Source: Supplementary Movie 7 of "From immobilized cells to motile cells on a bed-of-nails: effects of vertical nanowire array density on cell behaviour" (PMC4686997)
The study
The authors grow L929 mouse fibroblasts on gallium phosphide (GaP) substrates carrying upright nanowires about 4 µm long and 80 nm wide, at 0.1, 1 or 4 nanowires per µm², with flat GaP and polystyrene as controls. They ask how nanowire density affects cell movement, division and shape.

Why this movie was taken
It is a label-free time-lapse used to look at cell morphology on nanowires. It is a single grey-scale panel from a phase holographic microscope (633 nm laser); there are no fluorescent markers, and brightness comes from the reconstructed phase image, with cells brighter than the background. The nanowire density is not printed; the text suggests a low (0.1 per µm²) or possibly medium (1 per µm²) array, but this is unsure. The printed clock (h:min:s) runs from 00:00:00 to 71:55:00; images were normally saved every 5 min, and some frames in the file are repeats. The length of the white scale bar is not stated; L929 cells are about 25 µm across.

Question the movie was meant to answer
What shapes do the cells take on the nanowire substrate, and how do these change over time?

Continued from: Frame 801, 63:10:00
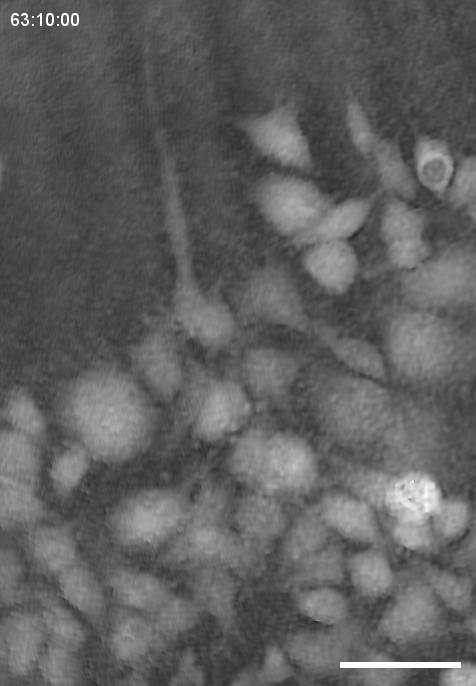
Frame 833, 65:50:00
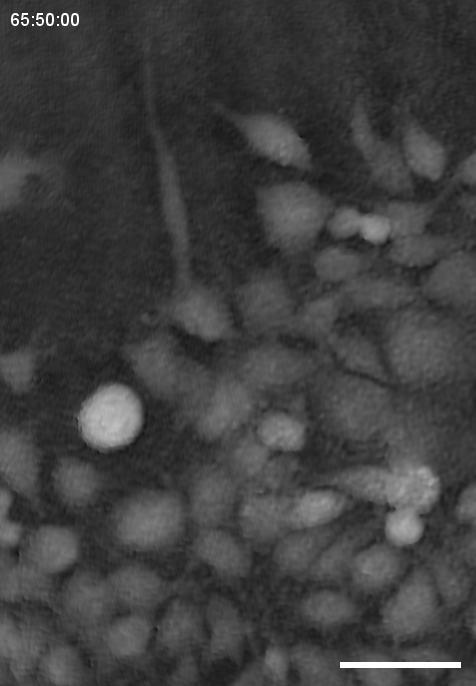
The fibroblasts round up and divide in quick succession where space remains. In the uppermost group, one compact cell is two bodies by 64:10. A broad cell to its right becomes a sphere by 64:30 and a doublet by 64:50, and a third follows by 65:30. The first two sets of daughters flatten within about an hour, so adhesion still recovers quickly. The oversized broad cell at the cluster's left, which has grown without dividing since at least 43:00, is a tall, smooth sphere by 65:30, probably in mitosis at last.

A mid-cluster cell rounds by 63:30, breaks into ragged lobes at 64:20 to 64:40, then is a single smooth oval by 65:00. Its recovery argues against death; irregular or failed cytokinesis is likelier, though overlap may hide a daughter.

The ringed cell's dark centre expands until it nearly fills the cell at 64:40, leaving a thin rim, then opens at 64:50 and is gone by 65:10. A swelling vacuole of dilute fluid that collapses or discharges would explain this. The cell then becomes an ordinary spindle without dividing. The long, narrow cell keeps its far anchor. The large cell loses optical thickness relative to its neighbours and its outline blurs, further supporting death.

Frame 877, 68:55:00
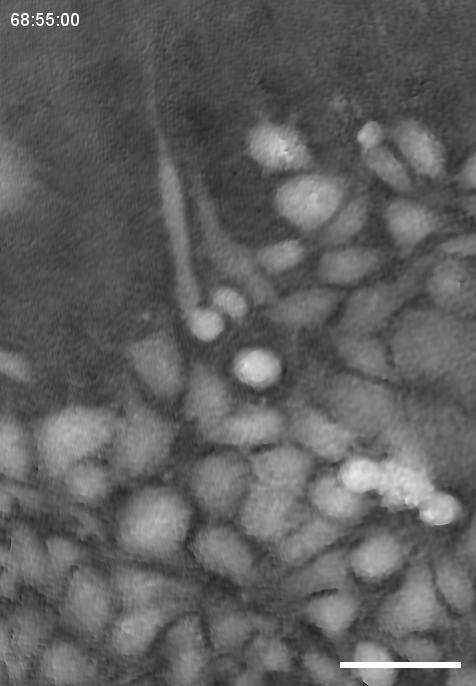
The fibroblasts keep dividing and re-spreading, and one oversized cell divides abnormally. The tall sphere at the cluster's left cleaves at 66:10 into at least three unequal lobes, clearest at 66:20; by 66:45 one lobe has shrunk to a knob on its neighbour, and two broad bodies spread. A multipolar spindle in a polyploid cell is a likely cause, and L929 cells that abort one division on nanowires can later split several ways (PMC4282547). The small cell beneath was already there.

The authors outline the long cell again at 66:30, with short side branches and leaving out the rounded body at its base. That body rounds up and splits by 68:45, confirming that it is another cell, while the long cell keeps its shaft and far anchor. Beside it, another fibroblast tapers almost parallel into open substrate. A new mid-cluster sphere may be entering mitosis.

In the uppermost group, a cell loses its curved tail at 67:15 and a clump of beads lies at the tip, gathering into a small sphere by 68:05, probably torn-off cytoplasm or a small dying cell.

The large cell's mottled body is now flanked by two spheres. These are neighbours: one has been rounded beneath it since about 65:00, and the other is a tapered cell that rounded up against it from 66:45.

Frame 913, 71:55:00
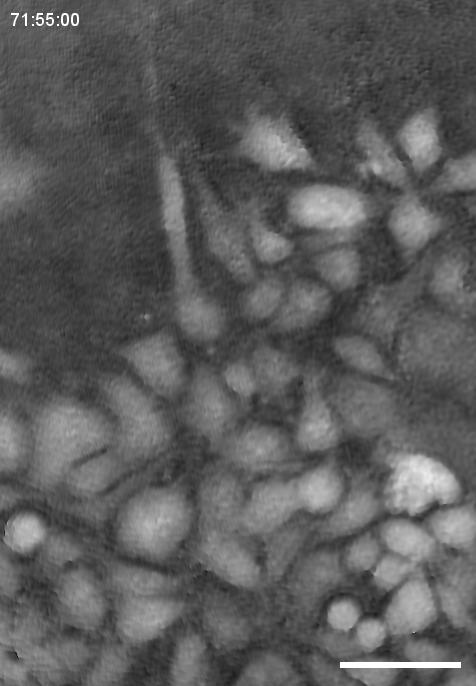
The fibroblasts end the movie still dividing and re-anchoring in a crowded layer. The mid-cluster sphere is two bodies by 69:05, confirming mitosis, and its daughters flatten within about an hour. Below the mottled mass, another cell rounds by 70:45, splits by 71:15 and has lower, angular daughters by 71:55; a nearby close pair is probably also newly divided, and a sphere at the left edge may be entering mitosis.

The spheres flanking the mass become lower, separate bodies by 71:55, as living neighbours would. From 69:55 an elongated neighbour slides along the mass, thickens, and by 71:15 cannot be told from it. The final thick, lumpy cap is therefore probably the large cell's remains under or beside that cell, and its extra thickness does not mean recovery. Clearance by engulfment remains unproven.

The grainy oval extends a side tail again by 70:55, then shortens it, another temporary anchorage. The second narrow cell broadens, while the long cell keeps its shaft and distant thread. Elongation can therefore be brief or last many hours, probably depending on how long adhesions hold.

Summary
L929 fibroblasts grip a surface through integrin adhesions, push it with actin, pull with myosin, and let go to round up and divide. Seven round founders settled at 00:00. Six had begun spreading by 04:00, and all six had divided by 15:10, making thirteen cells. Daughters usually flattened within about an hour, then kept exchanging compact, wedge, star and tailed shapes as anchorages formed and failed. Second-generation divisions began at about 21:40 and brought the count to about 24 by 35:45. Division continued to the end, packing the lower field, while some edge cells still reached into open substrate.

The unusually large founder stayed round for over four hours, distorted twice as if trying to cleave (04:50 to 06:20), then re-spread at about 07:00 as one cell. It re-rounded by 35:45, blebbed from about 41:15 (the authors label blebs at 43:00), blebbed violently at 49:00, and turned mottled within minutes at 52:00. What is probably its corpse, with a neighbour beside or over it, formed a lumpy cap at 71:55. The surface therefore supports adhesion and repeated division for most cells, but not all.

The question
The movie answers this partly. The cells start as spheres (00:00) and become angular, star-shaped or tailed (16:20), then wedges, spindles and broad flat sheets (35:45). Two cells outlined by the authors became extremely long and narrow: the first from about 26:35 to 40:00, the second from about 60:00 to the end (71:55). At high density many interior cells are compact. Most shapes are temporary, changing within minutes to hours and at each division, but the narrow form can last half a day. What the movie cannot show is whether nanowires cause these shapes. The wires are unresolved, their density is uncertain, and crowding increases with time. In the authors' separate polystyrene movie many cells also remain compact at 13 to 20 hours, so roundness alone is not evidence of wires.

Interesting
First, some divisions seem to fail. The large founder's summed optical thickness never halved around its distortions, so aborted cytokinesis leaving a polyploid cell is likely, and death followed two days later. Another cell grew without dividing for at least 23 hours, then cleaved into three or more lobes at 66:20 that settled as two cells. Aborted and multi-way divisions are known for L929 on GaP nanowires (PMC4282547), but here the link to wires is a guess. DNA and tubulin reporters, with annexin V, on wires and flat GaP would test it.

Second, cycle lengths vary widely. Eleven first-generation daughters divided about 12 to 19 hours after birth. The uppermost sisters cleaved only 20 minutes apart (29:20, 29:40), but three cluster pairs differed by four to five hours, so inherited regulators do not fix the timing alone. FUCCI lineage tracking on wires and flat GaP could show which phase varies.

Third, the long cell seems to move cytoplasm out along a tail that stays anchored: a rounded body with a thin tail at 59:15 becomes a thick shaft beyond a narrow base by 71:55. I am fairly sure of the shape change, less so of the flow, because a neighbour overlapped the base. Labelled paxillin and cytoplasm, laser cutting of the thread, and electron microscopy of its tip could reveal the flow, the tension and whether a wire is the anchor.

